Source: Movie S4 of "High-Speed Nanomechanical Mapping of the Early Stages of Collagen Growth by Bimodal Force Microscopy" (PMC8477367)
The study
The authors build a high-speed bimodal atomic force microscope, which records height and mechanical response together, and use it to film purified bovine type I collagen (3 µg/mL, no cells) assembling on mica in phosphate-buffered saline with 300 mM KCl, pH 7.4, at 22 °C.

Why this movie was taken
It is a test at a higher imaging rate than most of the study, using a faster cantilever (first mode about 647 kHz). It shows collagen nanoribbons on mica. Left panel: topography, colour scale 0 to 20 nm, brighter is higher. Right panel: phase of the cantilever's second vibration mode, 79 to 86°, dark purple low, yellow to white high; this is one of the signals used to calculate mechanical properties, not a modulus map. Both panels show the same area. There is no fluorescence. Scanned at 368 × 96 pixels, 543 lines per second, 5 frames per second; printed clock 0 to 20.6 s. Scale bar 200 nm.

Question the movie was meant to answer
What can be resolved in height and second-mode phase at this rate, and does anything change during the recording?

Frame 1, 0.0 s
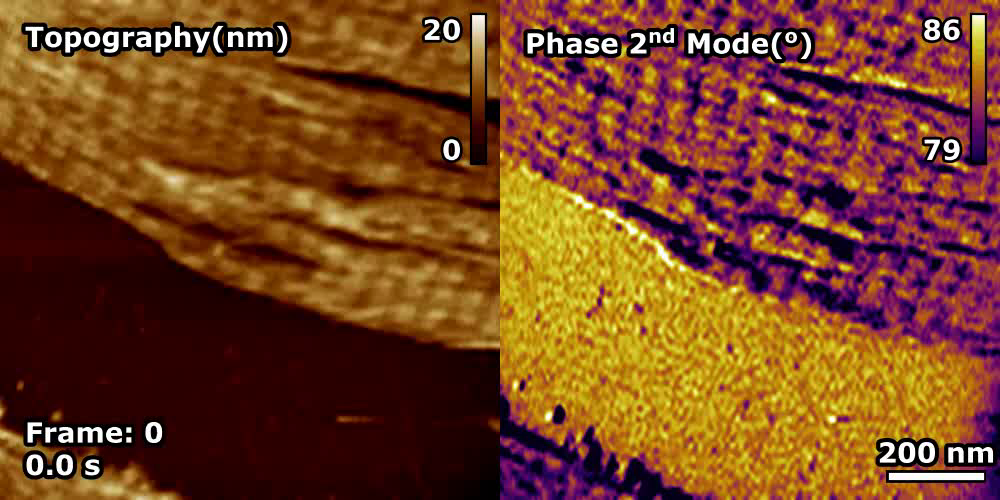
Purified type I collagen has already assembled here into a broad, multi-stranded sheet on mica, with a second assembly entering at the lower left corner and bare mica between them. Each building block is a triple helix about 300 nm long and 1.5 nm thick. In other work, such helices pack side by side with a stagger that gives a D-period of 64-67 nm (PMC8877100), and potassium-rich buffer on mica favours aligned, banded ribbons. No cells or enzymes guide this; charge pairing, hydrophobic contacts and the mica lattice suffice.

The sheet stands about 7 nm above the mica on average, with ridges near 10 nm, so it must be several molecules thick. Its strands run nearly parallel, separated by narrow clefts where lateral packing is incomplete. A faint texture crosses them and already repeats every 63-67 nm in height and phase, so it is very probably D-banding.

The second-mode phase is high and even on stiff mineral, lower and patchy on collagen, as expected for a softer, hydrated protein. The extremes along clefts and margins probably include tip-tracking effects, so they are not direct stiffness readings. The recording will test whether this architecture stays resolvable at five frames per second, and whether strands grow, shift or close their clefts.

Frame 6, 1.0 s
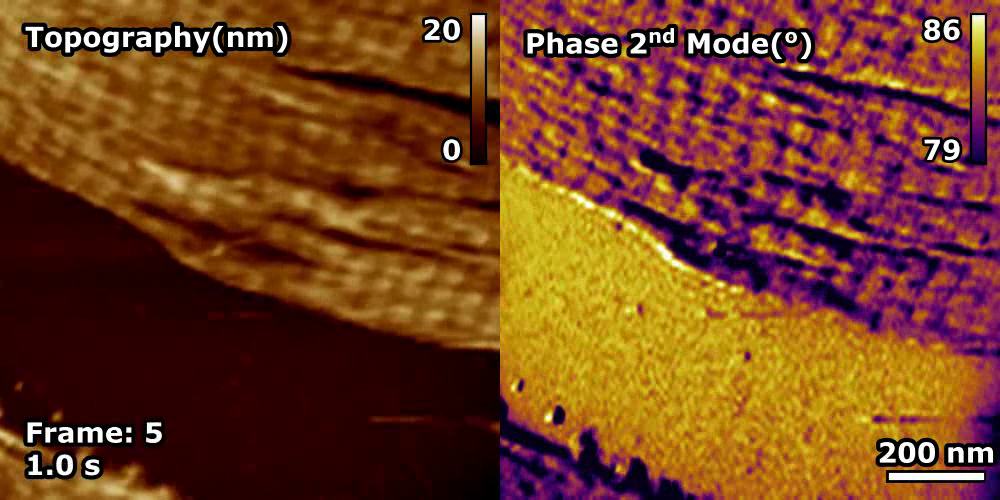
The collagen sheet holds its architecture over this first second: its margin, clefts and strand paths stay in place, with no visible growth or cleft closure. That fits helices held by many lateral contacts, which would all have to break for a strand to move, although one second is too short to exclude slow growth.

The cross-texture now forms clearer rows across neighbouring strands in both height and phase, spaced about 63-66 nm, which fits D-banding in register between strands. Its clarity does not show that the collagen became more ordered: after the first image, each displayed image behaves as an average of about three successive scans, so grain falls on the inert mica too, and a brief event shows in three frames.

One candidate for real motion is a thin filament across the cleft near the lower margin, more distinct than at the start. It may be a loosely held strand or simply better resolved. Streaks on the mica are probably single passes in which the tip dragged a weakly bound molecule, or scan-line glitches; none leaves a lasting deposit.

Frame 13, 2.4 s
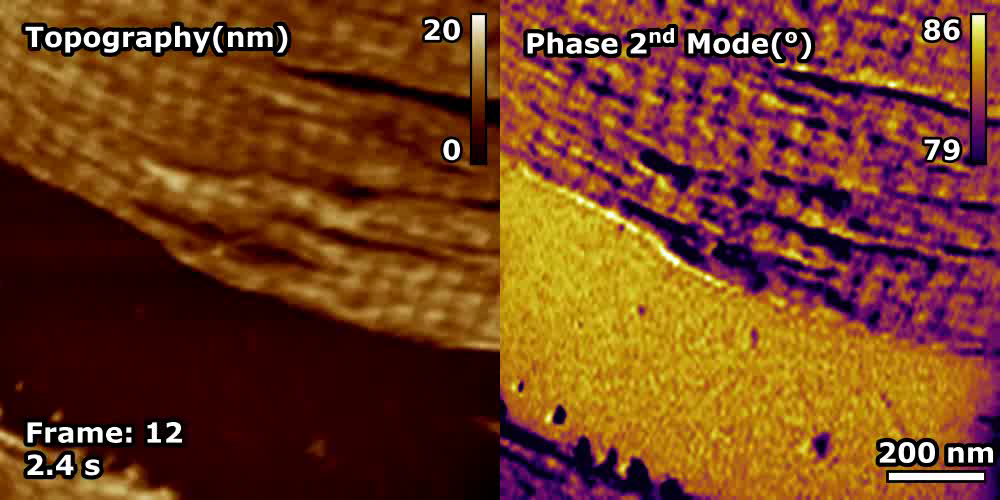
The collagen sheet stays locked in place while material on the neighbouring mica comes and goes, so the mobile fraction here is weakly held adsorbate, not packed helices. A compact low-phase patch, about 50 by 30 nm, lands on the mica between the two assemblies. It is faint at 2.0 s and full by 2.4 s, which is what one landing within a single scan near 2.2 s looks like after frame averaging, so gradual build-up need not be invoked. It stands several nanometres above the surface, as expected for softer adsorbed material, perhaps a small collagen aggregate; its identity is a guess.

A smaller spot nearer the sheet fades by 1.6 s, then one appears about 45 nm away, closer to the margin. It could be one particle hopping or two separate binding events, and tip pushing could contribute. Neither joins the sheet, so this is not yet growth.

The filament across the cleft persists, favouring a real bridging strand over noise.

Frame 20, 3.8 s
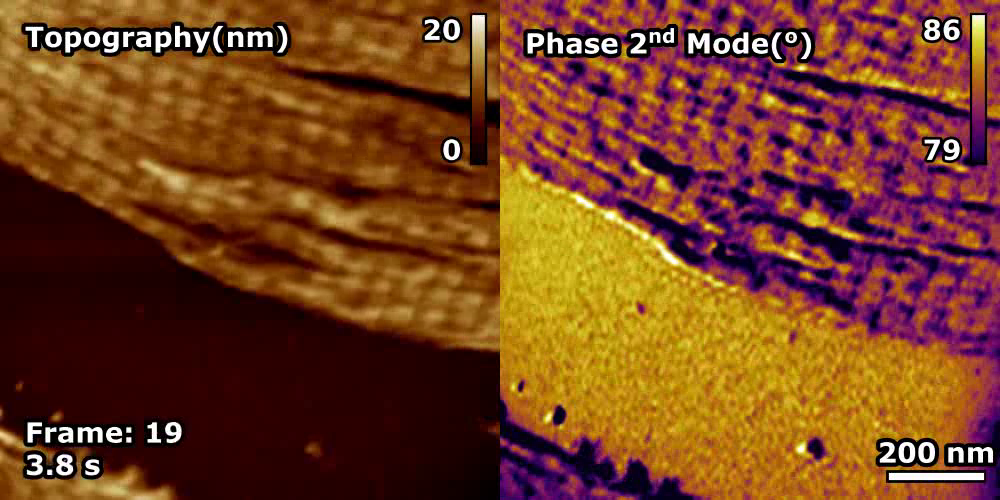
The collagen sheet remains fixed while weakly bound material keeps relocating on the mica beside it. The small low-phase spot near the sheet holds its place until about 2.8 s, is gone by 3.2 s, and by 3.4 s a similar spot sits roughly 75 nm away, nearer the margin, where it stays. A second such step slightly favours one particle hopping between binding sites over unrelated landings, though unbinding and replacement, or pushing by the tip, remain possible. Another small spot nearby never moves, so attachment strength probably varies from site to site.

The larger patch also persists and looks more compact, perhaps shifted by 10–15 nm. Its new high-phase flank is probably a tip-edge effect, as at the sheet margin, rather than a stiff part of the particle.

Inside the cleft the bridging filament endures, and the nearby phase detail changes without a matching height change, so I see no strand joining or detaching. Neither spot nor patch has joined the sheet.

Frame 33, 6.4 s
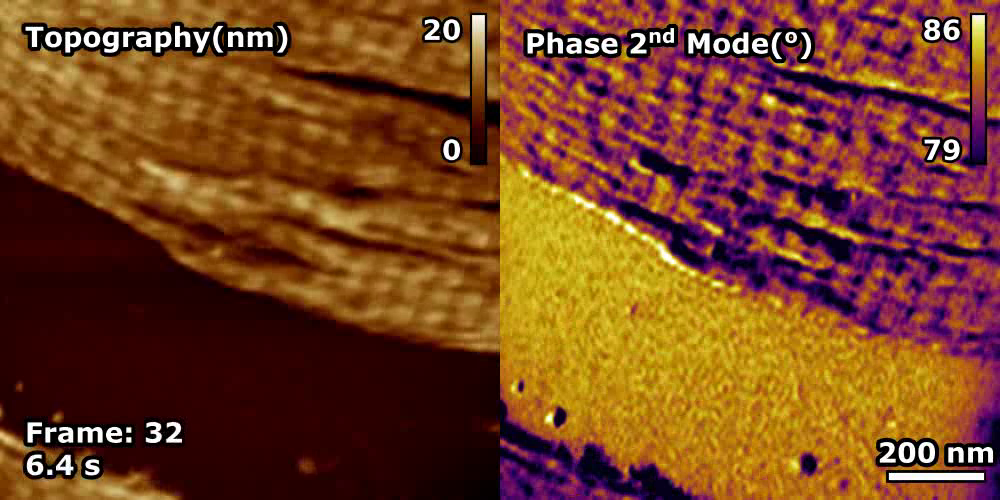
The packed collagen stays put while the adsorbed material on the mica loosens further. The small mobile spot fades from its last site by about 4.4 s and for a few scans neither site is clearly occupied. A spot then appears roughly 40 nm closer to the sheet, strong by 5.2 s, holds until about 5.8 s and is gone by 6.4 s. The gap makes release and rebinding at least as likely as one continuous hop. Its loss beside the margin could mean capture by the sheet, but with no lasting bump there, release into the buffer or displacement by the tip is equally possible.

The larger aggregate creeps almost 40 nm away from the sheet in both height and phase while nearby landmarks stay still, so this is not stage drift. Its high-phase flank weakens, probably through a changed tip-edge contact. The spot I called immobile has weakened and shifted about 15 nm, so its anchoring is also loose.

The cleft filament is less distinct, and the phase around it has changed; it may have bent or partly detached, but the cleft has not closed.

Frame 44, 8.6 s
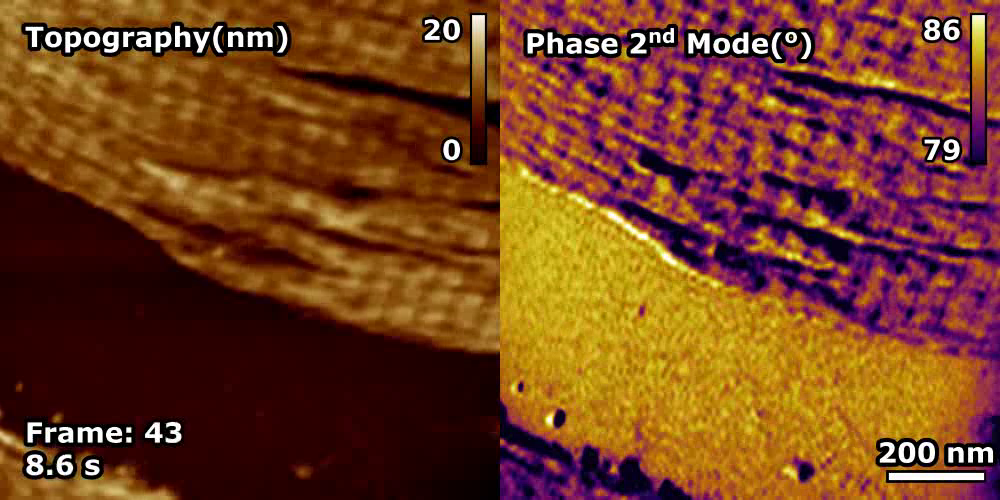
The collagen sheet remains locked in register, with its margin, clefts and cross-rows unchanged, while the material on bare mica makes only small adjustments. The weakened spot beside the sheet shifts about 20 nm by 7.2 s, then regains full contrast by 8.4-8.6 s at the place it occupied in the first seconds. A preferred binding site on the mica would explain such a return, whether the same particle stepped back or another replaced it.

The larger aggregate drifts another 15 nm or so away from the sheet without a clear loss of area. A thin, faint low-phase tail, about 50-80 nm long, now runs from its sheet-facing side, and averaging neighbouring images shows it recurring on that side. This suits a loose strand end protruding from a flexible tangle. The high-phase flank is weak, then returns by 6.8-7.0 s; the particle may be turning or deforming under the tip, and this is not a stiffness change.

The second assembly's ragged border also shifts slightly, as loosely held ends might. The cleft filament is clearer again in height, which weakens my suggestion that it partly detached. Nothing has visibly joined the sheet.

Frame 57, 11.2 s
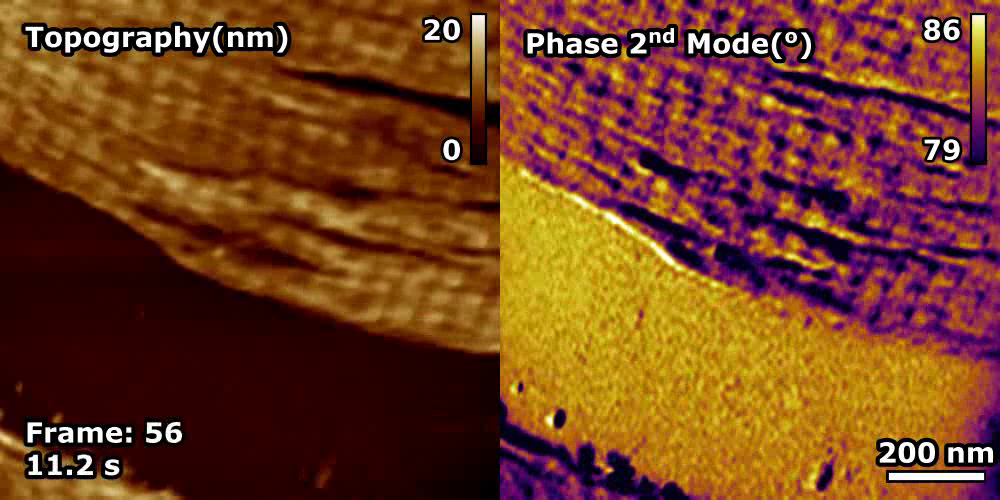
The clearest change is in the loosely held aggregate on the mica, which stretches and then jumps while the packed collagen sheet stays fixed. It stays compact until about 9.4 s, then elongates from roughly 45 to 60 nm by 10.4 s without moving. At 10.6-10.8 s the old and new outlines overlap in the averaged images, so it moved nearly 50 nm within about one scan, mostly parallel to the scan lines. By 11.2 s it rests there as a slanted body about 65 by 25 nm with similar area. The particle probably loosened some contacts, then slipped; tip dragging could do the same, and its identity remains unknown.

A high, low-phase streak crosses the sheet's margin at 10.6-11.0 s, the footprint of one pass in the same scan as the jump. An earlier streak lies on the mica near 10.0 s. They may be molecules caught by the tip or feedback glitches, but neither leaves added collagen.

By 11.2 s a small spot reoccupies the site beside the margin that emptied near 6 s, suggesting a preferred binding place.

Low phase inside the cleft gathers into a more compact patch beside the filament by 9.4 s and persists, perhaps because a loose strand shifted. The cleft stays open, with no visible growth.

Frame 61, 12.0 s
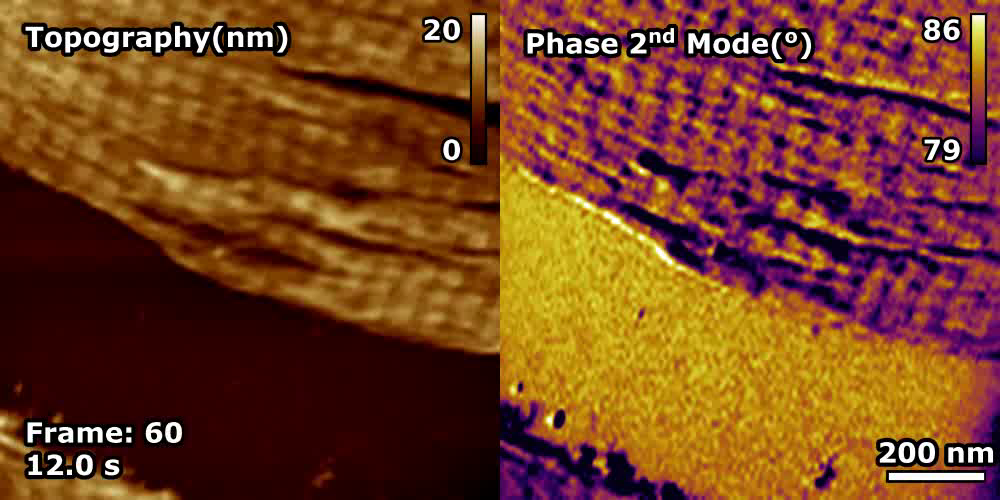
The second assembly, not the large sheet, now gains material at its edge. A curved, low-phase strand lies along its mica-facing border, reaching several tens of nanometres. It looks the same at 11.6, 11.8 and 12.0 s, which after frame averaging is what one scan near 11.8 s would leave. By 12.0 s the gap behind it has largely filled with low phase, and topography rises there to about 5 nm above the mica. A single helix is only 1.5 nm thick, so this is probably a bundle or a thick loose end rather than one molecule. It may have docked from solution, where helix ends and side contacts are exposed, or slid or splayed from the part of the assembly beyond the field edge, perhaps pulled by the tip, so net growth is unproven.

The mobile aggregate becomes slightly shorter and bent, then irregular by 12.0 s, which suits a flexible particle re-forming its contacts better than steady spreading. Two particles near the second assembly and one beside the sheet hold their sites, while the spot at the margin shifts about 25 nm by 12.0 s. The large sheet keeps its margin and clefts; only the phase detail near the cleft filament shifts again.

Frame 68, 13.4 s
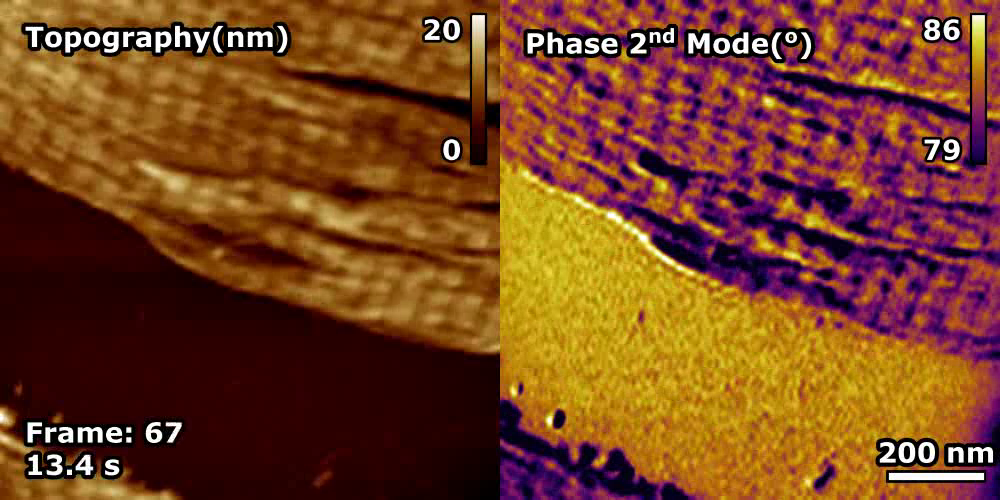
The large sheet now shows its first convincing internal movement: a thin marginal strand beside the cleft bows toward the mica, locally displaced by roughly 15 nm, little more than one scan line. The low-phase cleft behind it widens and lengthens, mainly between 12.2 and 12.8 s, then holds. Topography shows the same bulge, while the margin farther along barely moves, so drift is unlikely. The strand stays attached at both ends of the gap. It probably had few lateral contacts there, so thermal motion, slack or tip pushing could bend it and expose more of the cleft. This is loosening at a packing defect rather than growth, and the phase there partly reflects the changed tip contact.

On the second assembly, the thin curved strand is no longer seen by 12.2 s, but the added lobe behind it stays: it reaches about 7 nm above the mica by 12.2 s and holds that height and its low phase through 13.4 s. Collagen height has therefore been gained at this border for over a second, whether by docking or by sliding in from beyond the field. The mobile aggregate returns to a slender, slanted form, about 65 by 27 nm, supporting a flexible particle that reshapes repeatedly.

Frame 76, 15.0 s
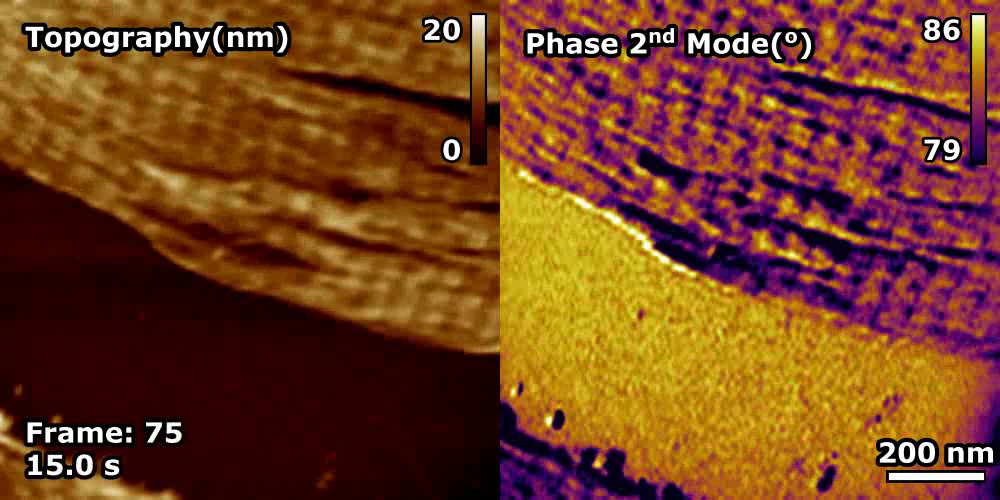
The bowed marginal strand has settled into a new held position: its bulge and the widened cleft behind it persist from 13.4 to 15.0 s, with the filament still bridging the gap. It neither springs back nor peels away, so this is probably a slack conformation pinned by packed collagen at both ends. The small phase changes along the cleft and a sharper kink in the margin may reflect slight shifts of the strand or of the tip contact.

The lobe added to the second assembly is now withdrawing: it holds about 7 nm above the mica until roughly 13.8 s, then falls to about 3 nm by 15.0 s as its low phase shrinks toward the field edge. The attachment is weak, so it is probably detaching or sliding back rather than consolidating.

Weakly held material on the mica also changes. By 14.8 s a faint cluster of low-phase specks appears about 200 nm from the mobile aggregate, toward the sheet, with little matching height; by 15.0 s the aggregate itself looks patchier. It may have shed fragments, new molecules may have landed, or parts of one thin strand may be showing; no transfer is visible. A streak beside the bulge at 14.4-14.8 s fits one tip pass and leaves no deposit, and I see no growth of the sheet.

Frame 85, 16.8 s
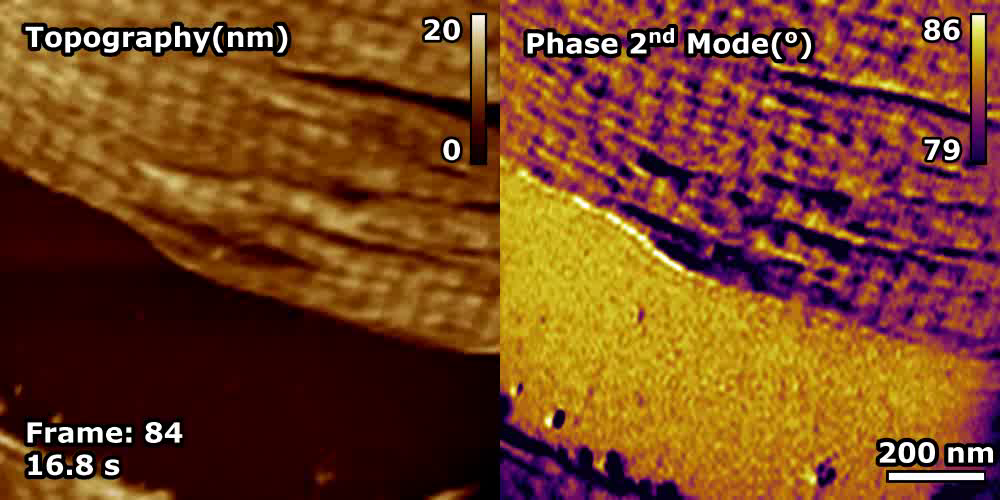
A thin, flexible collagen-like strand probably lay briefly on the mica between the loose aggregate and the sheet. The specks line up at 15.2 s into a faint low-phase track about 150-170 nm long that runs up to the aggregate, then break up by 15.6 s and are gone by 16.0 s. This makes my shed-fragments or separate-molecules reading less likely than one extended strand, and it lies on the same side as the short tail the aggregate showed earlier, though a tip-dragged trail is possible. One triple helix is about 300 nm long, so this could be part of one helix tethered to the aggregate. The aggregate is compact and irregular at 16.8 s, about 50 by 40 nm, so the strand may have been drawn back in or have desorbed.

The lobe on the second assembly has almost completely withdrawn by 15.8-16.6 s, so its extra collagen was held for only a few seconds.

Another spot adsorbs about 80 nm from the sheet at 15.6 s, remains at 16.0 s and is gone by 16.2 s, without visibly joining it.

The bowed marginal strand keeps much of its displacement, but its kink smooths by 15.6 s, its peak eases from about 12 to 8 nm, and the low phase behind it becomes more continuous. The strand has probably relaxed into a smoother arc, with a changed tip contact; the cleft stays open and no growth is visible.

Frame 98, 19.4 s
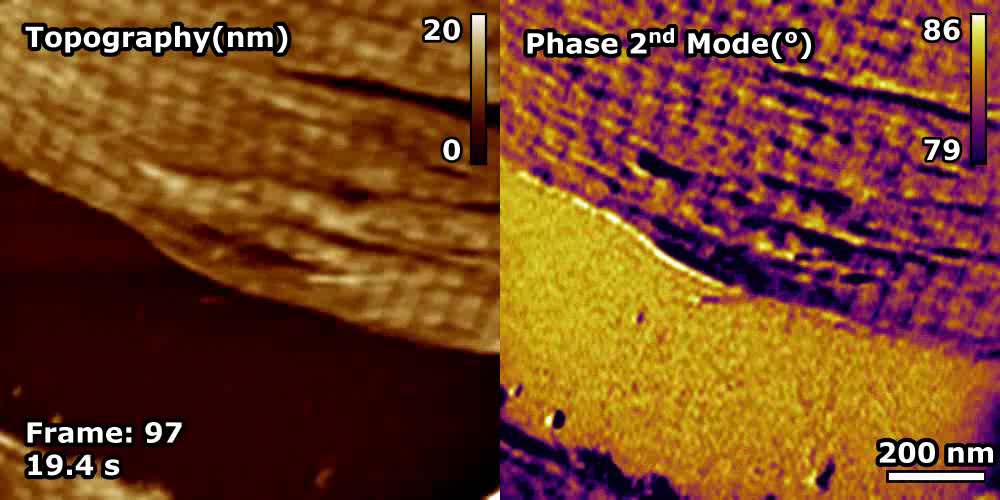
The loosened marginal strand has begun to unzip farther along the sheet's edge, so its earlier "settled" position now looks like a pause rather than a stable end state. Its high-phase rim changes little until 18.6 s, then lengthens toward the tightly packed, cross-banded collagen by 19.0 and 19.4 s, by several tens of nanometres overall. The low phase behind it deepens and runs farther in the same direction, with only a subtle bulge in height. Bending strain probably concentrates where the free strand meets packed collagen, so lateral contacts there fail next. Streaks on the scan lines sit at the same place at 19.0-19.4 s, the footprint of about one pass, so the tip may be pulling on the strand or catching a freed piece.

On the bare mica, a thin straight low-phase line roughly 200 nm long is visible from about 17.8 to 19.2 s, running away from the margin. Its length and thinness suit part of a single adsorbed helix; a similar line was faint there in the first seconds, so this may be a favoured track. A second adsorbate about 100 nm from the aggregate shows at 17.2-17.6 s, as one scan would, then mostly goes. Small particles near the margin are gone by 19.4 s, with no sign of capture. The mobile aggregate narrows into a slanted form, and the rest of the sheet keeps its architecture.

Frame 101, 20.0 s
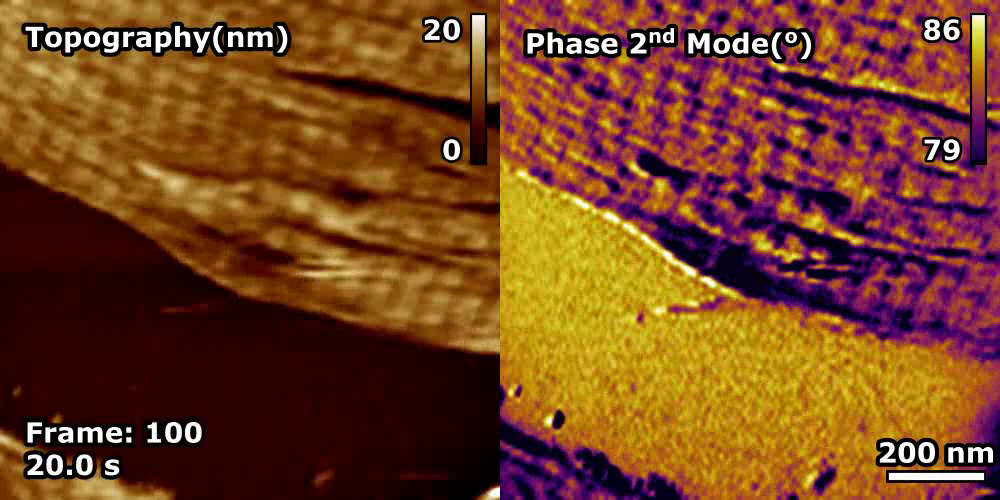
The marginal strand keeps unzipping, and the loosened zone now reaches into collagen that was still cross-banded at 19.4 s. Patchy low phase along the edge at 19.4-19.6 s joins by 19.8 s into a nearly continuous band more than 100 nm farther on, erasing the rows there, and it persists at 20.0 s. In height, the bulge subsides where it began while the margin some 200 nm farther along swells about 13 nm onto the mica. Slack is probably passing along the strand as its side contacts fail in turn, although the margin beyond has not clearly moved outward. Lower phase alone could also mean a changed tip contact.

The cleft itself now changes. The bright knob of the bridging filament, steady until 19.4 s, fades from its place at 19.6 s, and by 20.0 s a knob sits about 25 nm nearer the margin while the cleft widens. The filament has probably been carried outward with the loosened strand.

A streak on the mica beside this front is absent at 19.6 s, then returns longer, over 100 nm, at 19.8-20.0 s, alongside more streaks within the sheet. They follow the scan lines, so a freed collagen end swept by the tip is likely, and the tip may be driving the unzipping. The mobile aggregate stays near its site, and no growth is visible.

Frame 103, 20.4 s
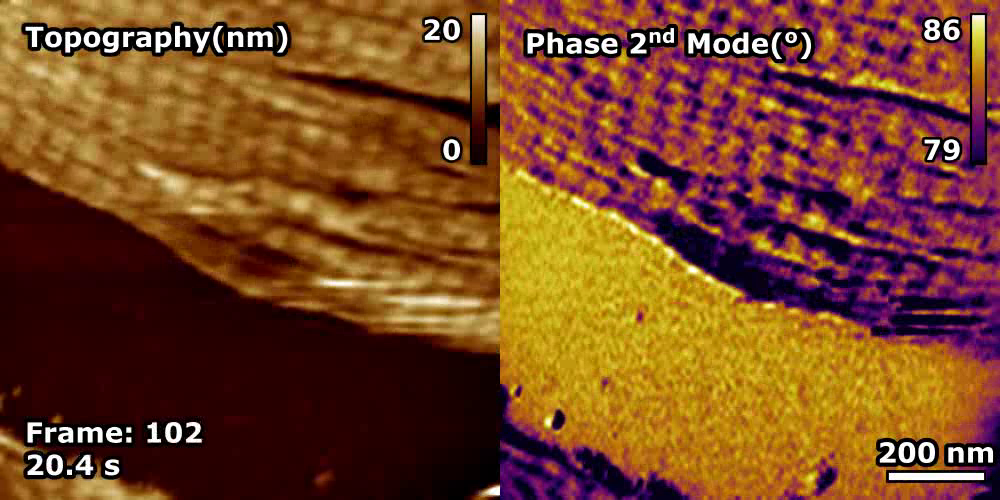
The loosened edge now fails abruptly in a new zone. The margin barely changes at 20.2 s and shows no streaks there, but at 20.4 s several streaks, some over 200 nm long, cut across collagen that was still cross-banded, roughly 200 nm beyond the earlier streaks within the sheet. Because each displayed image averages about three scans, and the image before has none of these streaks, they come from only the newest scan in the average and are a diluted record of one pass. They are high in topography and very low in phase, which suits a lifted or mobile strand catching the tip as its side contacts fail. They follow the scan lines, so they could also be brief feedback loss, and one pass cannot show whether the banding beneath is lost.

Behind this front, the low-phase band stays continuous and the widened cleft remains, so the loosened stretch has not re-zipped. The streak on the mica is gone without a deposit, so any swept end has lifted, shifted or desorbed. The far upper cleft and the aggregate hold nearly still, confining the failure to the margin, where strands have neighbours on only one side.

